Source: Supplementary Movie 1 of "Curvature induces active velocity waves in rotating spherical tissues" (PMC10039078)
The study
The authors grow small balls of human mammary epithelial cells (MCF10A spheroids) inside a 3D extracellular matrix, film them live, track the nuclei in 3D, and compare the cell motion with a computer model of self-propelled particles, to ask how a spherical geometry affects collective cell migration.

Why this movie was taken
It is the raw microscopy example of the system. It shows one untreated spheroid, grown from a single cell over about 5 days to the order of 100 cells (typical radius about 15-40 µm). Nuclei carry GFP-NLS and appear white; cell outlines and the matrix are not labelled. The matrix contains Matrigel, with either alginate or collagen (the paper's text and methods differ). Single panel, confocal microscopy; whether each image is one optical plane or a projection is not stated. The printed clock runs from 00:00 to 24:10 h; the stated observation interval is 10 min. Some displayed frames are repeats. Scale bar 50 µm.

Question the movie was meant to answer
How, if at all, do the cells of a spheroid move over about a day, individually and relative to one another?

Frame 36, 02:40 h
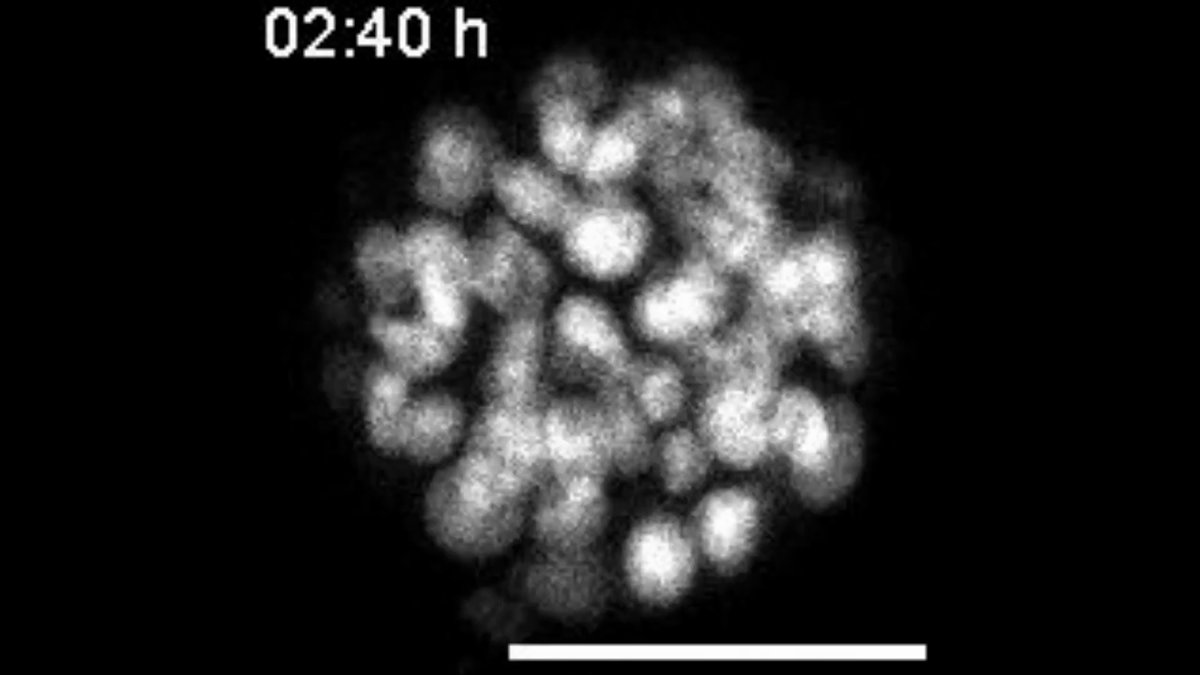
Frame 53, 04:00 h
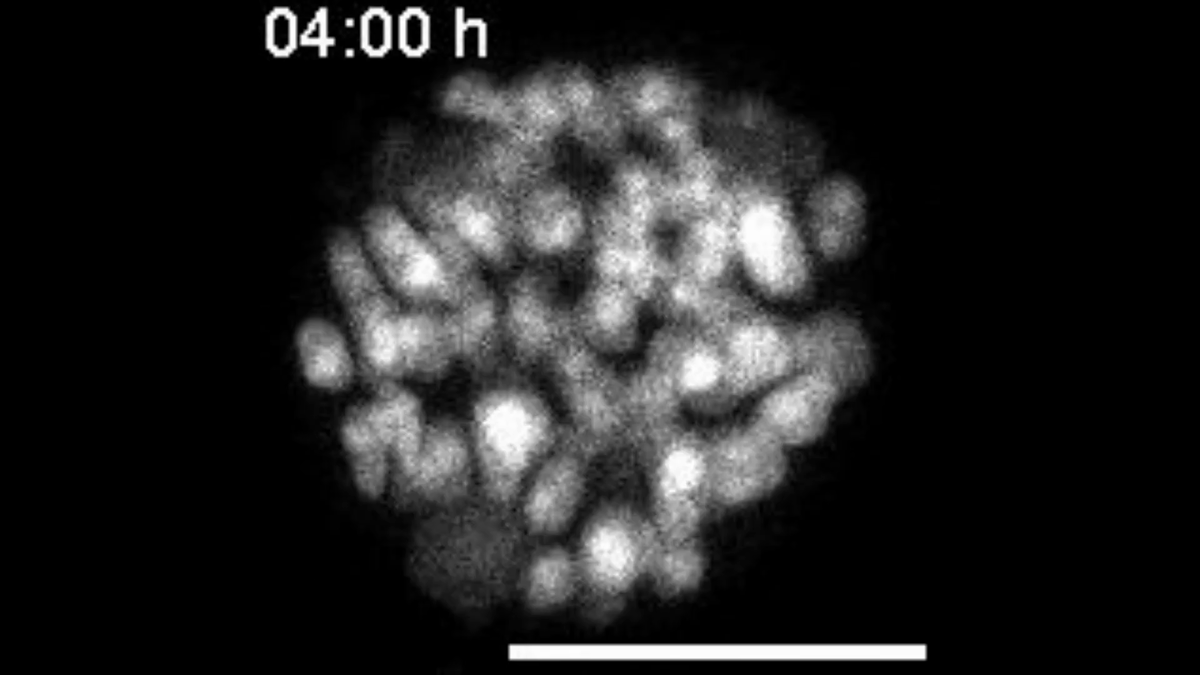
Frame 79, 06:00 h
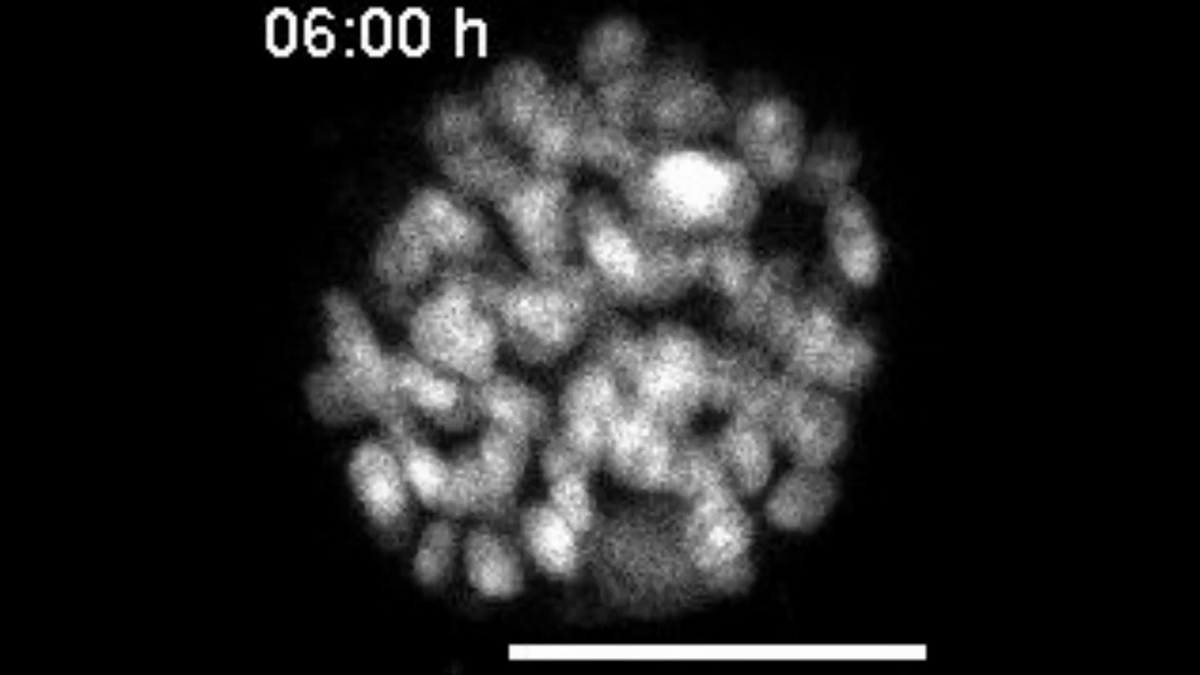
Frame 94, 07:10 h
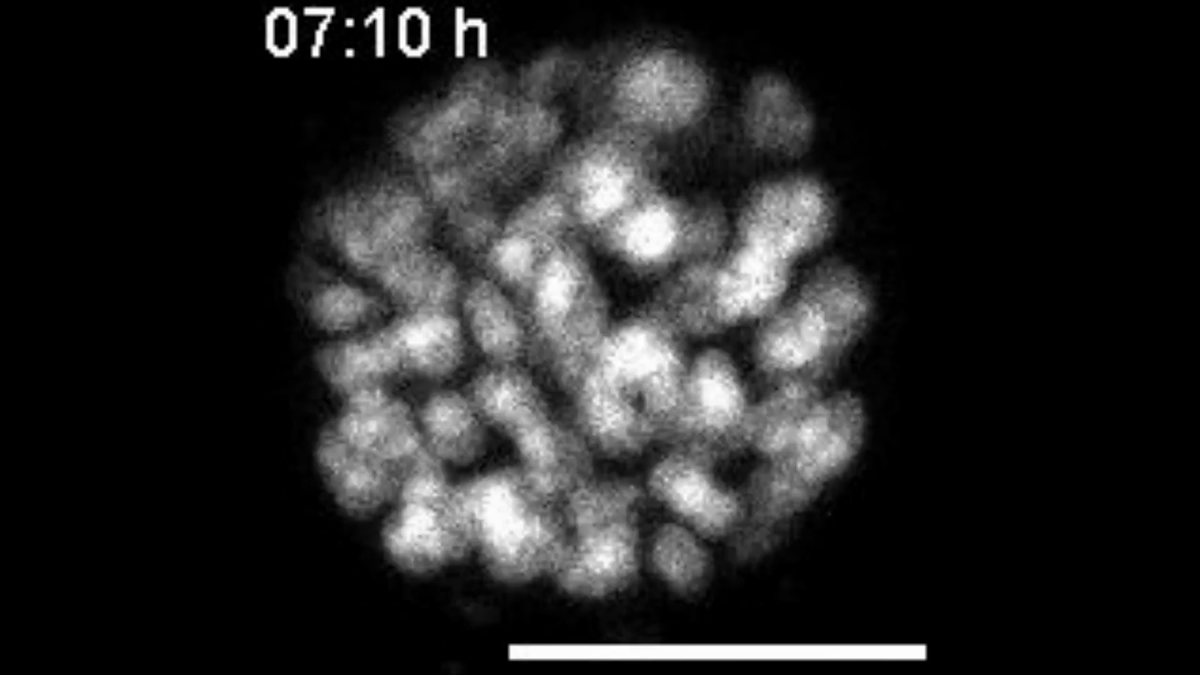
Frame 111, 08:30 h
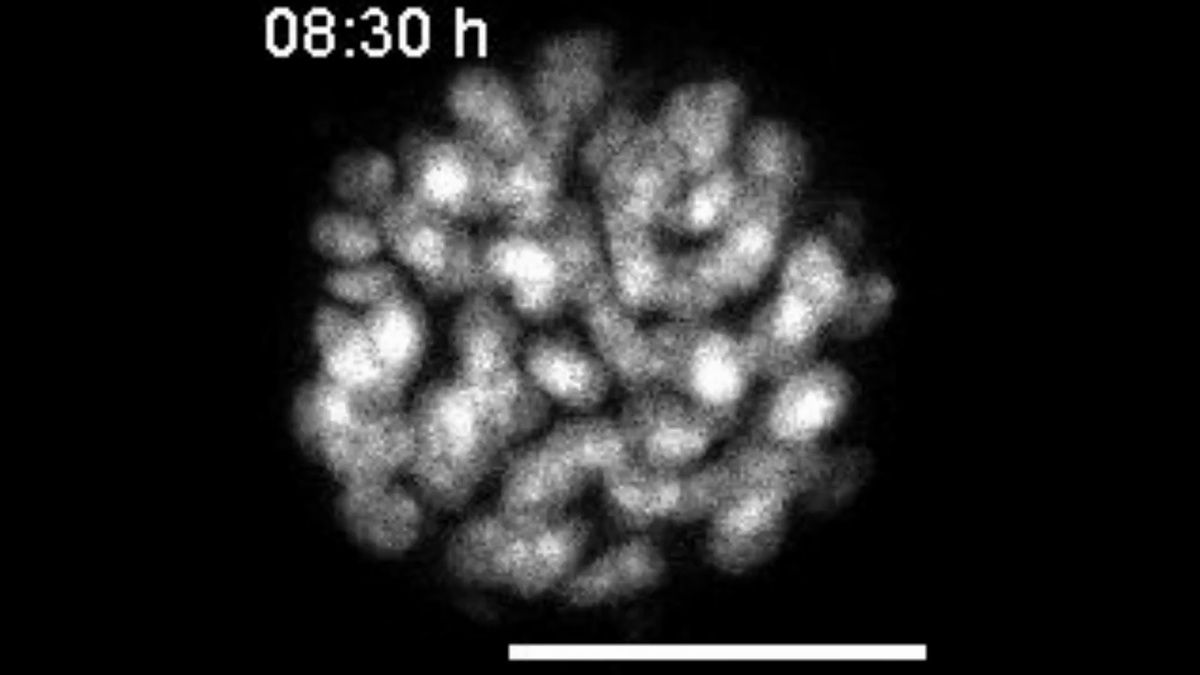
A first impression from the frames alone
The axis seems to wander along one arc, because the roll keeps one direction while the in-plane turn fades, returns and reverses. Seen: from about 04:00 to 23:20 cells on the visible face keep travelling up and left. The in-plane turn meanwhile nearly vanishes at 09:00-10:20, returns strongly at 11:10-18:50 and weakly reverses at 19:40-21:10. Inference: a freely diffusing axis should change roll direction as well. Here its in-plane component seems to stay along one line, roughly lower left to upper right, while the line-of-sight component swings through zero. A lasting asymmetry could bias the axis, such as anisotropic matrix, a nearby coverslip, a local basement-membrane defect or a stable group of dominant outer cells. One spheroid could also do this by chance, and the roll direction is known only coarsely.

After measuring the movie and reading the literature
Spinning cell ball keeps one rough axis
For about 18 hours one ball of breast cells turned about an axis that stayed within one patch of directions, which a slow random wander can explain, although this axis was far steadier than is typical for such balls.

What was tested against the reading comes first. If this axis wandered freely with the mean persistence the paper reports (1.8 h), it would hold one roll side for 18 h in 5.5% of simulated spheroids and would never be this tightly bunched. Even at about 7 h, the slowest spheroid in the paper's inset as I read it, such bunching is rare (0.2%). The axis is therefore unusually steady, and ordinary persistence does not explain it.

The observation itself is real, in one spheroid. From 04:00 to 23:20 the visible face moves up and left in 110 of 116 steps. The in-plane turn reverses weakly at 09:00-10:20 (8 of 8 steps), is strongly positive at 11:10-18:50 (45 of 45) and reverses again at 19:40-21:10 (8 of 9). The flow has the profile of the near side of a turning ball, and synthetic balls confirm the method. The in-plane part of the axis stays between -159 and -121 degrees in 18 of 18 hourly bins, while its tilt passes through zero. Before 3 h the axis pointed almost at the viewer.

The inference was that a freely diffusing axis should have reversed its roll, so that a lasting asymmetry may be at work. That does not follow. The axis turns about 15 degrees per hour. Random walks with exactly those turns and random directions keep one roll side in 57% of runs from the start and 93% from hour 4. They are as bunched as the data in about 20%, or 35-51% after noise correction; the azimuth range alone is narrower than most (P 0.02-0.13 with raw hourly steps). The path is no more like a single arc than chance gives. What is unusual is how slowly the axis turns, not where it goes. A cue that slows the axis would be hidden in this comparison, and the matrix is unlabelled, so a local anchor stays at about 15-20%.

Elsewhere, 1 of 4 large spheroids in Movie 2 shows a steady line with a changing in-plane turn, possibly this same one; the four share no common line. The cue-free model holds one half-plane in 93% of resolved frames in one run, though more loosely than the data.

The paper already states that the axis is commonly stable with random reorientations, more persistent in larger spheroids. Its Fig. S1i contains one non-decaying curve, and Fig. 2g one trace with a nearly fixed axis over roughly 3-22 h. Either may be this spheroid; that is inference. PMC10903482 reports alveoli that never change rotation direction. What is left is a directional description of one spheroid, with no demonstrated cause.

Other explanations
1. Lasting bias (matrix, coverslip, basement membrane, leader cells): about 20%. FOR: points (a)-(c) above; one Fig. S1i curve that plateaus near 0.7. AGAINST: axis pointed elsewhere in hours 0-2; no excess bunching over a slow walk; 4 large spheroids of Movie 2 share no common line, though this cannot exclude a cue local to one spheroid.

2. Slow axis from strong internal order (cell-cell alignment) rather than chance wandering alone: overlaps the best explanation; FOR: paper finds larger spheroids more persistent. Not separately testable; about 7%.

3. Depth, focus or projection artefact: about 2%. FOR: a face view under-reads roll. AGAINST: steady image size before 23:20, in-plane turn sign recovered in synthetic tests.

4. Bulk drift or repeated frames: below 1%. Hourly mean centre drift was at most about 0.7 px per step before hour 23, against 5-8 px flow at the centre.

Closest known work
PMC10039078 (source, opened): nearest. Same: spheroids, persistent but randomly reorienting axis, size dependence, a non-decaying case plotted. Left as new: only the directional path in one spheroid and its comparison with a random walk.
PMC10903482 (opened, passages): human mammary organoid alveoli rotate persistently, 'without changing the rotation direction', perpendicular to the branch axis. Same: lasting direction in mammary tissue, here with an obvious geometric axis. Differs: alveoli on branches, in-plane optical flow, no wandering-axis analysis.
PMC12424739 and PMC4686989 (abstracts only, not opened): egg-chamber rotation from Fat2 feedback and geometry; polarity-velocity feedback giving coherent rotation in confined sheets. Searches 28-30 and 35-38 gave nothing closer.

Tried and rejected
Five-parameter fit with free translation: roll and translation trade off. First Movie 2 dot threshold missed most nuclei, refitted. Synthetic floor for false roll 0.12-0.16 rad/h (large) and up to 0.3 (small), so small-spheroid lines, many near 60-100 deg, are not used for or against a common axis. Matching Movie 1 to a Movie 2 spheroid by in-plane turn failed. First arrow detector disagreed with frames and was replaced. My earlier reading that half-plane retention alone settles the matter was too strong: it is a weak statistic, so bunching was added. Noise-corrected values for hours 3-22 are unreliable (one slow, noisy hour) and are not used. Movies 4-7 not opened.

